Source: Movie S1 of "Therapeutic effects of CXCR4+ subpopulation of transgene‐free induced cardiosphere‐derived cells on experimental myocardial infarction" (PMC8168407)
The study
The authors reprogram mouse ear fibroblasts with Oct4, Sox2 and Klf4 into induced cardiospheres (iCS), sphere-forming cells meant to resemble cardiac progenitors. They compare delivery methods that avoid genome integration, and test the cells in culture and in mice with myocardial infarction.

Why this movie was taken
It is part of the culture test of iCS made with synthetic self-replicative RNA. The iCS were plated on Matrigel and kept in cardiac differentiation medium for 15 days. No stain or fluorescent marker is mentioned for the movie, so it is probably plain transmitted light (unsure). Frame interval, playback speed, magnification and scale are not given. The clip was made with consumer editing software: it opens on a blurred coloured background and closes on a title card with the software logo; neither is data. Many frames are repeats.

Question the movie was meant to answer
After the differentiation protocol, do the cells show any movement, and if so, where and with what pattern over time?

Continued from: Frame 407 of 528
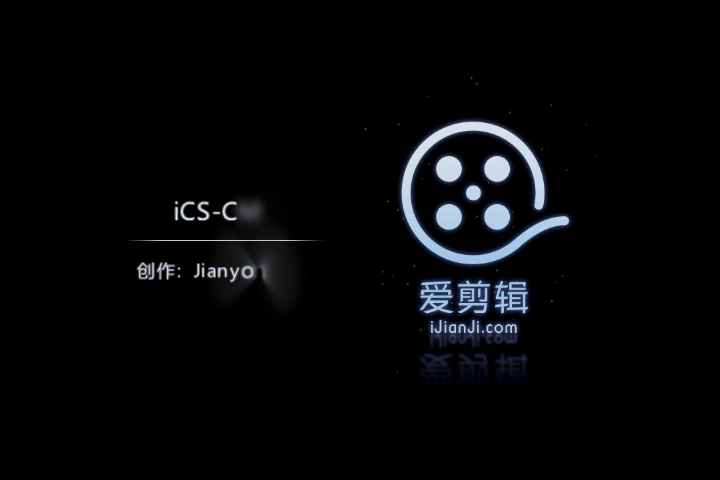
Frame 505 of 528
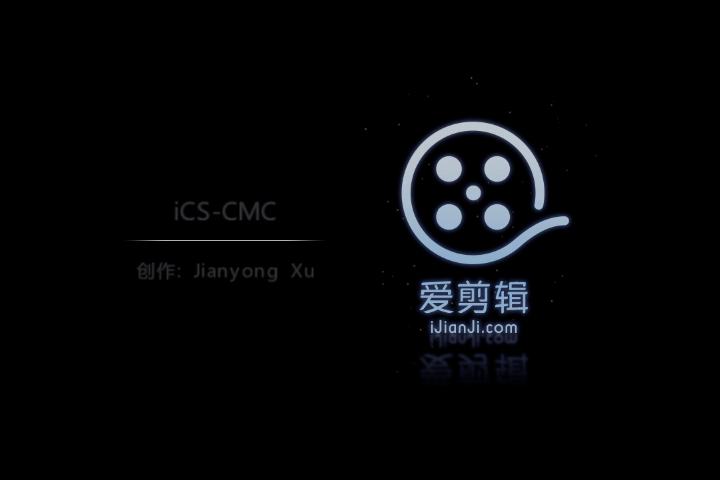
The iCS-derived culture does not return in this interval, so the case for contraction neither gains nor loses support. Only the closing title completes and then fades, and its "iCS-CMC" label names the cells without adding evidence of their identity.

The evidence remains four similar contractions of one cluster at a fixed place among quiet neighbours, each a quick pull and a slower release. Without a frame interval the absolute speed is unknown, but the shape and the recurrence do not depend on it. Together they fit muscle-type twitching better than fibroblast tension. They do not separate cardiac cells from a group of skeletal myotubes, although a whole cluster moving together fits coupled cells more easily.

Drug responses could help. In cardiomyocytes studied elsewhere, β-adrenergic stimulation raises cyclic AMP, which speeds pacemaking and calcium reuptake. A faster beat with quicker relaxation would favour a cardiac-type programme over myotube twitching or passive movement, though this movie includes no such test.

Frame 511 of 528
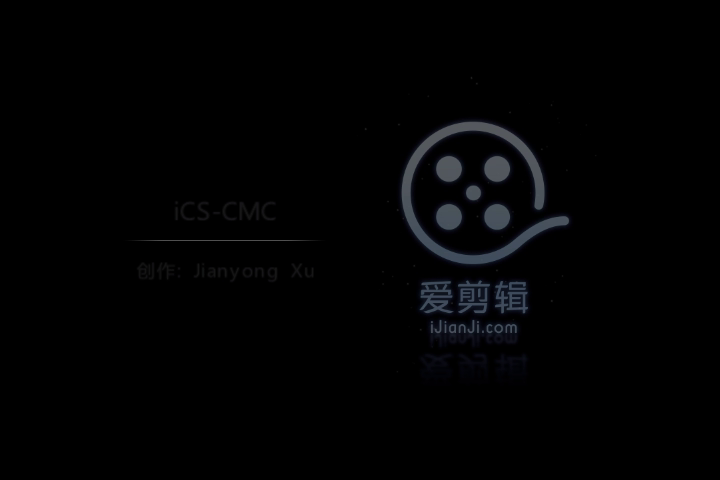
The iCS-derived culture stays out of view while the closing title and software logo dim evenly in place, so the cells' contractile state gains no new evidence, and the fade says nothing about their survival.

The culture footage covers one beating cluster with its attached lobe, plus a second, flatter cell patch that stayed still, so it cannot show how often iCS become contractile. In other cardiac differentiations, the share of beating aggregates varies widely between preparations, probably because cell density and local signals affect how many cells commit to the cardiac lineage. A control matters here, because adult mouse fat stroma can give spontaneously beating, troponin-positive cells without added factors (PMC7810870). Counting moving clusters across many wells, alongside unreprogrammed ear fibroblasts given the same medium, would show whether this beating depends on reprogramming or could come from cells already present in the ear culture.

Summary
ICS-derived cells, made from ear fibroblasts, occupy the culture footage from frame 151 until it fades out by about frame 396; the rest is titles. They form a dense, multilayered cluster joined to a paler, thin-rimmed lobe, with flat and rounded cells and a second, flatter patch nearby. The ragged fringe suggests attachment to the Matrigel and earlier outgrowth.

The cluster contracts four times, starting near frames 175, 235, 317 and 375. Each time its edges draw inward over about three frames by roughly 1–2% of its width, then release more slowly to the same outline. The outgrowth side and neck move most, the opposite rim less, and the whole lobe is carried toward the cluster. Cells touching the fringe are dragged slightly; distant cells and the second patch stay still. Probably, mechanically joined cells shorten together. In cardiomyocytes studied elsewhere, calcium-triggered sarcomeres drive such shortening and gap junctions synchronise it; neither is visible here. Between beats the cluster rests, with no visible crawling, division or detachment.

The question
Yes: the cells move. One dense cluster contracts and recoils repeatedly, about 175–185, 235–245, 317–327 and 375–386, towing its attached lobe. The last falls within the fade, where the lobe's movement is clearest. Still, sharp distant cells argue against stage drift and focus change.

The pattern over time is repeated but uneven: about 60, 82 and 58 frames from start to start, with the cluster at rest most of the time. The beats are not replayed copies of one another. Only about three of every five frames are new images, and the frame interval is unknown, so no beat rate can be given. Four beats are too few to define a rhythm, and movement alone would not establish cardiac identity.

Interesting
1. Contraction has a repeatable internal order: neck, lobe and outer rim reach their inward limit first, and the cluster's centre peaks later and slides toward the far rim (177–181, 237–241, 319–324). Excitation may spread across the cluster, or regions may differ in stiffness or load. The order is clear in three beats; the cause is open. Fast calcium imaging with traction-force measurement would separate these.

2. The paler lobe moves as a whole toward the cluster with little change in size, so it probably does not contract. It could be a fluid-filled cyst lined by epithelium, suggesting that some cells took a non-cardiac fate. Confidence is moderate for towing, low for identity. Confocal sections with E-cadherin, ZO-1, troponin and lineage markers would test this.

3. Beating is confined to one cluster, while the second patch and the scattered cells show none of their own. They may be unreprogrammed fibroblasts, other derivatives, or muscle-like cells lacking coupling. The contrast is clear, their identities are not. Lineage tracing, fibroblast and cardiac markers, and electrical pacing of the quiet cells would distinguish these.

